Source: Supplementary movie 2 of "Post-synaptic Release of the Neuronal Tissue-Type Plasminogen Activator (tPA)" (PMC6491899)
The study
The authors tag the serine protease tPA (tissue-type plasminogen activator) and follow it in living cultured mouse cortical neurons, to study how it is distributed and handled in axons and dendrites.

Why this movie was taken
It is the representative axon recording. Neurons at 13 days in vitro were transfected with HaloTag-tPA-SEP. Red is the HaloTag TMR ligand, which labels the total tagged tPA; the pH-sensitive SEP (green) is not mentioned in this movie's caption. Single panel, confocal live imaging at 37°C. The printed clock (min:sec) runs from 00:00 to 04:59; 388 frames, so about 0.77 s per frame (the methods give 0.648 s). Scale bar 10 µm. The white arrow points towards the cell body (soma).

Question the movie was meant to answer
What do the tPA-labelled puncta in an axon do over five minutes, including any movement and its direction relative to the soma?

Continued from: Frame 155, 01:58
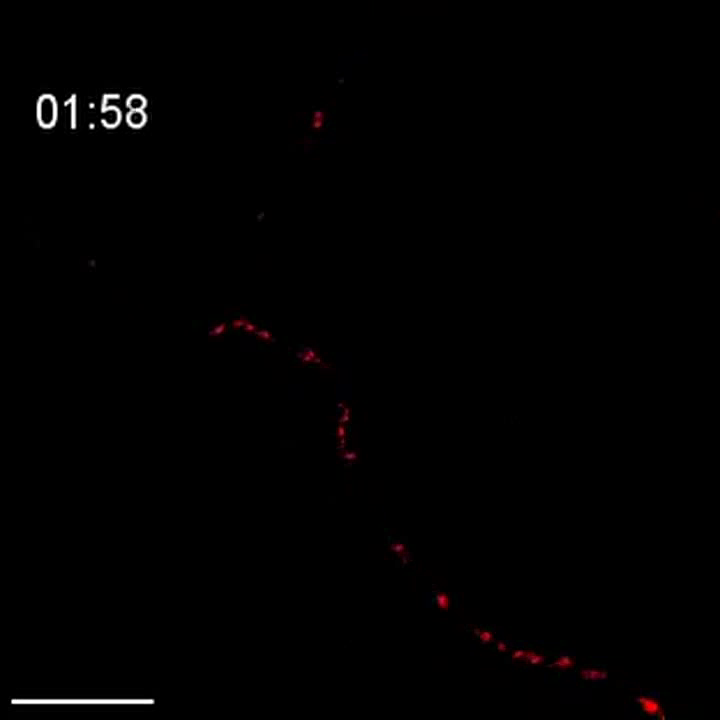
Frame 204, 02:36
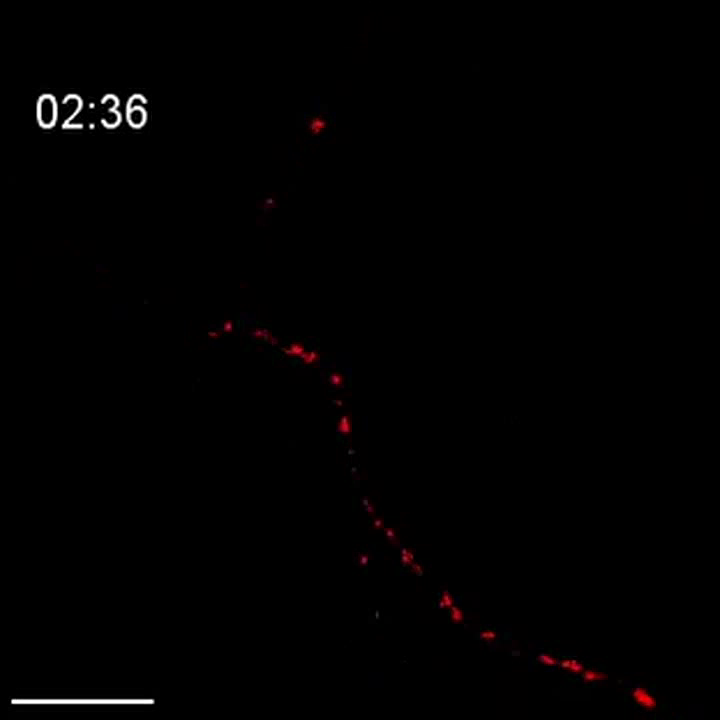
The axon sends a bright tPA carrier or small group outward through the drained mid-trunk, past its parked puncta. Between 02:09 and 02:19 this signal climbs about 18 µm from soma-ward of the lower site almost to the site just below the bend, averaging about 1.8 µm/s, probably on kinesin. It refills the gap as it goes, with small homeward puncta mixed in. The sites just beyond the bend, just below it and at the lower stop stay occupied throughout, and the passing signal leaves the lower one in place. A bright cluster also persists nearest the soma, gaining a tail of carriers by 02:17 and then losing most of it.

In the upper arm, a carrier creeps outward to the parking place by 02:08. Another leaves there at about 02:17 and runs homeward to the fork, with a slower one behind it. In the other arm, a bright group moves outward about 4 µm by 02:10, then apparently turns back homeward. A fast homeward arrival follows at 02:28–02:34, covering about 10 µm at nearly 2 µm/s.

Off-axis puncta run both ways along one line that ends about 2 µm clear of the trunk, so they probably belong to a separate neurite.

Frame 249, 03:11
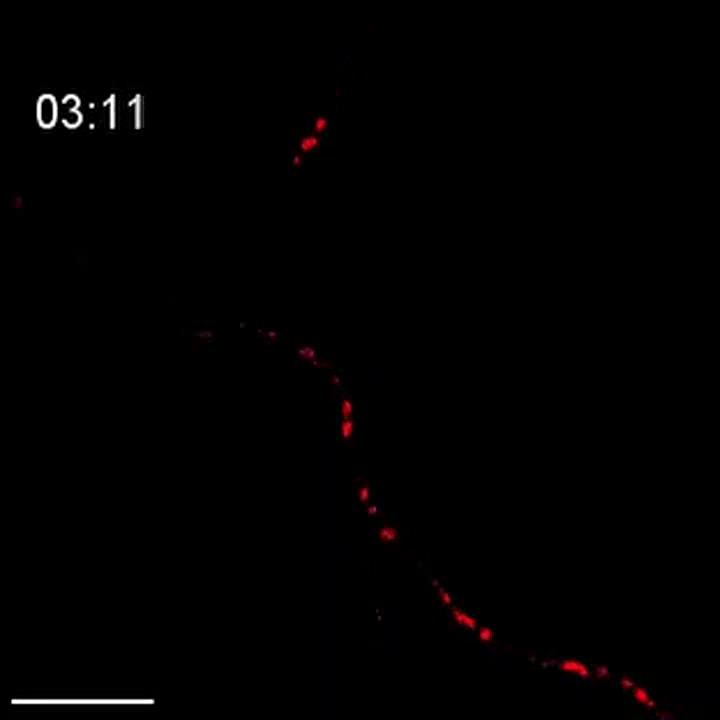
The axon draws down the tPA waiting between fork and bend and passes it homeward beside carriers that do not move. The site just below the bend stays loaded throughout; a group advances about 6 µm to its outer side by 02:48 and is gone by 03:00, when more puncta lie farther homeward. This suggests transit past a local stop. By 03:11 the site is paired again, while the one just beyond the bend has dimmed but is still occupied.

Homeward of mid-trunk, carriers spread into a spaced chain at 02:48, then repack from 02:54 to 03:05. By 03:11 tPA lies slightly farther out, either newcomers or carriers that backed up. The large cluster nearest the soma separates into several puncta, confirming crowding rather than one fused compartment.

In the upper arm, a carrier runs homeward about 6 µm at nearly 2 µm/s from 02:36 to 02:40. Another wavers in the same stretch and fades by 02:43, while the parked carrier dims but stays. From about 03:00 at least two carriers come in from farther out at about 1.5 µm/s, so that by 03:11 three occupy the site and its soma-ward edge, probably brought by dynein.

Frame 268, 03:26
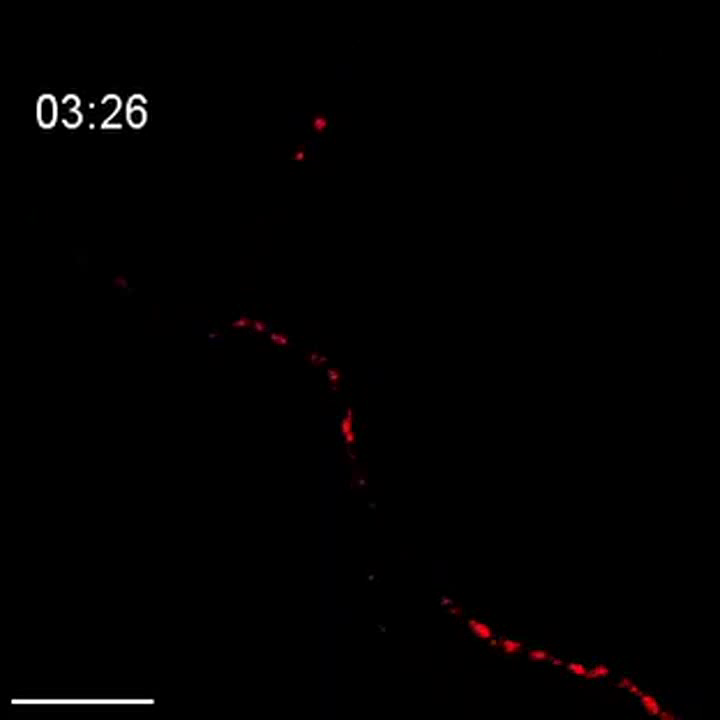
The axon drains its mid-trunk homeward while fresh tPA carriers leave the upper arm and one runs out along the other. Three mid-trunk groups crowd together by 03:13. The packed cluster then covers 3–4 µm toward the soma by 03:16, at over 1 µm/s and probably on dynein, before slowing and stringing out. By 03:26 a gap of roughly 10 µm holds only dim puncta, and tPA has collected from the lower stop, about 12 µm homeward, almost to the edge nearest the soma. That stop stays loaded throughout while its neighbours come and go, as does the site below the bend, so parked carriers and through traffic share the same stretch.

In the upper arm, two carriers leave the parking place. The leader reaches the fork region by 03:17 at about 2 µm/s, and the fork then brightens. Two others stay behind, almost motionless for ten seconds, showing that neighbours on one stretch can be released independently.

From 03:20 one carrier sets out from the fork into the other arm and covers about 9 µm in five seconds, probably on kinesin, so outward supply continues even as the trunk drains homeward.

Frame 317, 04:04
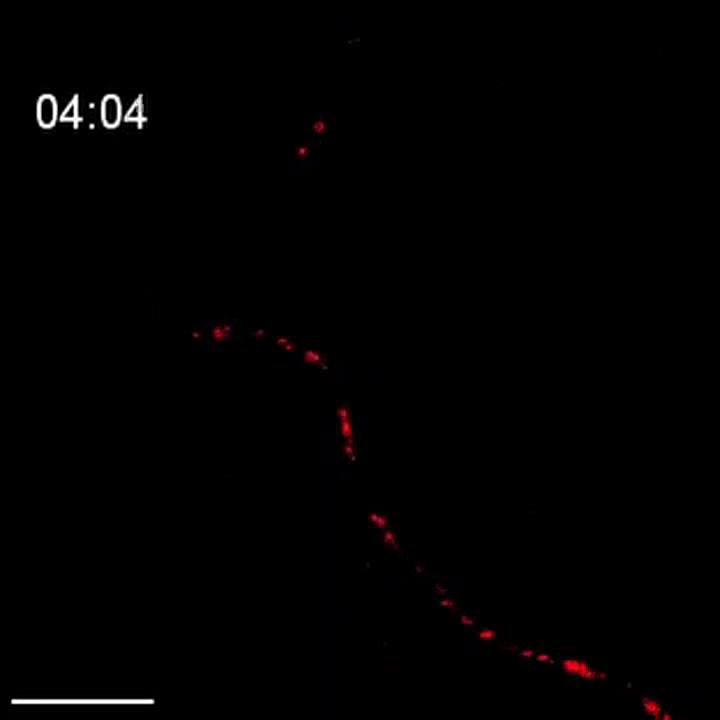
The axon refills its drained mid-trunk from the soma side, empties it homeward, and then sends a carrier far out along the upper arm. From 03:27 to 03:35 puncta climb about 8 µm through the gap at roughly 1 µm/s, probably on kinesin. The same stretch then drains toward the soma at about 1.2 µm/s until 03:42, so this outward move reverses within seconds, though crowding hides whether single carriers turn round.

The next filling is mainly homeward. A group leaves the upper trunk around 03:55 and runs about 6 µm into mid-trunk by 04:00, at about 1.4 µm/s, probably on dynein, while slow carriers nearer the lower stop shift by only 2 µm. The puncta left farther out at 04:04 are therefore not one advancing convoy.

Two carriers run outward in the upper arm at about 2 µm/s. One leaves the fork around 03:31 and reaches the inner parked carrier by 03:36. The other, probably drawn from the bright group beyond the bend, leaves at 03:47, passes both parked carriers and lies about 7 µm beyond them by 03:57. The parked pair stays put, so they do not block the track. In the other arm, a punctum creeps about 4 µm toward the fork, with pauses.

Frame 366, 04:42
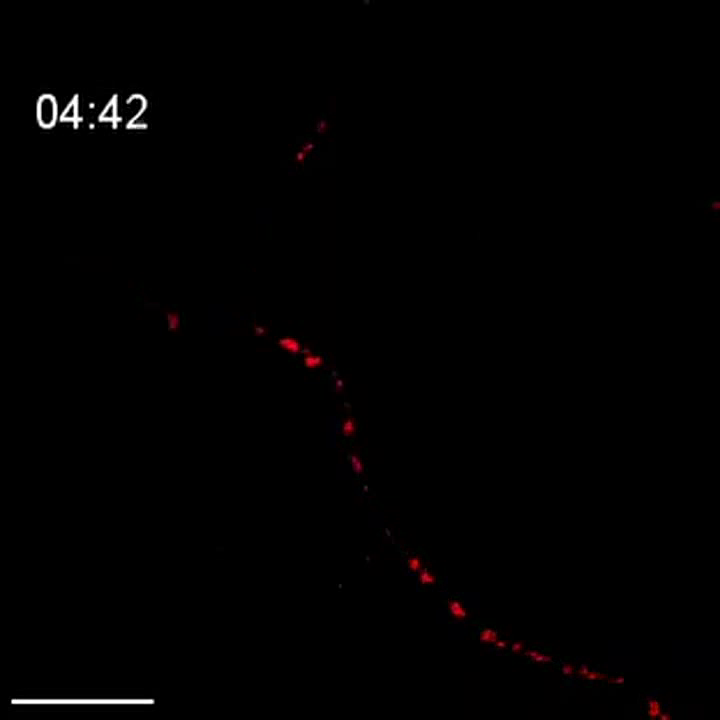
The axon passes tPA carriers through its trunk in pulses, and the mid-trunk ends by draining homeward again. A bright group collects at the bend by 04:16 and disperses by 04:23 as the site just below it brightens. That site then dims, with a punctum about 3.5 µm homeward by 04:30, so it probably releases the newcomers to dynein while retaining its own carrier. The mid-trunk fills as a chain around 04:16 and by 04:42 has a gap of roughly 6 µm, with distinct groups now parked homeward of it. The lower stop stays occupied even when most of its signal briefly sits 2 µm nearer the soma.

In the upper arm, one carrier comes in from farther out at 04:27 and pauses beside the outer parked carrier. It then runs homeward past both, rests for about 3 s some 5 µm beyond the inner one, and goes on toward the fork by 04:38. Dynein probably pulls it, and its stop lies where no carrier was parked, so it need not mark a fixed site. Both parked carriers persist, the outer one dim and fluctuating, and the inner gains a faint neighbour. By 04:42 the fork has thinned and two bright clusters occupy the bend, the next supply.

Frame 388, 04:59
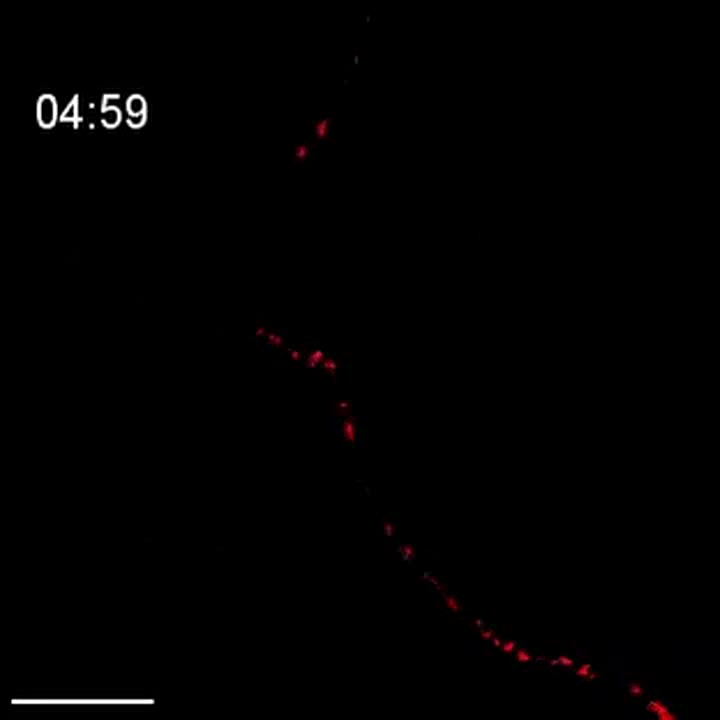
The axon ends the recording still moving tPA in both directions beside carriers that stay parked. The bright clusters at the bend spread into a string by 04:45, while the site just below stays loaded. A partner behind that site's homeward side at 04:54 then runs toward the soma, covering about 8 µm by the end at over 1 µm/s, probably on dynein. The other arm delivers a fresh group that creeps only about 1 µm between 04:50 and 04:54, then strings out toward the bend by 04:59.

In the upper arm, the outer parked carrier dims almost to nothing at 04:45–04:46 as a faint punctum creeps outward beyond it. Its place stays faintly visible afterwards and is bright again from 04:52, about when carriers arrive from farther out, so it has probably gained newcomers. I called it too firmly held, although focus drift could explain the brief fading. The inner carrier stays.

Over five minutes, then, tPA carriers alternate motor-driven runs and pauses in both directions, with homeward movement only slightly ahead, while a few puncta keep their places for most or all of the recording. The marker cannot tell secretory vesicles from endosomes.

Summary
This axon carries tPA in many separate membrane-bound carriers, probably secretory vesicles mixed with some endosomes, and shuttles them both ways along the same path. Runs of about 1–2 µm/s fit microtubule motors: dynein homeward and, assuming the usual axonal polarity, kinesin outward. The larger stream alternates. A homeward wave from the far arms sweeps through the trunk (00:00–00:40), slowing and crowding at mid-trunk on the way. A convoy near the soma then moves outward about 20 µm (01:02–01:28), meets homeward carriers and jams at mid-trunk; the jam clears mainly homeward (by 01:44). A second outward run crosses mid-trunk at nearly 2 µm/s (02:09–02:19), homeward draining follows (03:13–03:26), and mid-trunk then fills and empties from both sides. Through all this some puncta barely move: those just below the bend and at the upper-arm parking place mark the same spots for five minutes, and one at the lower stop does so from about 00:25. Overall tPA was neither cleared nor wholly mobile: a moving population streamed past a parked one.

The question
The movie answers this well for direction, less well for single carriers. The puncta move both ways, pause, and in a few places stay put. Clear homeward runs occur at 00:00–00:17, 00:41–00:50, 03:13–03:17 and 04:27–04:38. Clear outward runs occur near the soma at 01:02–01:19, in mid-trunk at 02:09–02:19, and in the upper arm at 01:30–01:55 and 03:47–03:57. In the sparse stretch of the upper arm I could follow about ten homeward and five outward crossings. In the crowded trunk, only about 55% of the moving signal travels homeward, and the balance swings from 74% homeward in the first 30 s to 35% at 01:00–01:30, so any homeward bias is small. For comparison, BDNF carriers in cultured cortical axons were mostly outward-moving (59% against 23%), at 0.73 µm/s on average (PMC1180452). This is one axon, and crowded puncta still swap identities between frames. The marker cannot reveal release or carrier type.

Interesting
Parked puncta share the track with fast carriers, which pass them in both directions (upper arm, 01:53 and 03:52; lower stop, 01:19). They could be vesicles held at boutons; in mouse cortex, NPY-tagged vesicles pause more often than chance at synapses (PMC9718525). I am confident that the spots stay occupied, but not that each holds one unchanging carrier, since neighbours merge with them. Bleaching one spot and watching for recovery, with a synaptic marker such as synaptophysin, would test both points.

Opposing streams meet at mid-trunk, and homeward travel then resumes (01:22–01:44). Carriers may obstruct one another, or a local varicosity may slow both streams. Confidence is high that the streams met, low that they interfered, because elsewhere carriers pass freely. Two-colour pulse-chase labelling and a membrane marker could separate these.

Groups travel as convoys, then string out into separate puncta (00:17–00:27, 01:19–01:22). Carriers may be released together by a shared local signal, rather than physically linked. Confidence is moderate. Comparing run starts with those of randomly shuffled tracks, while imaging calcium, would test synchrony; super-resolution or correlative electron microscopy would show whether carriers are attached.

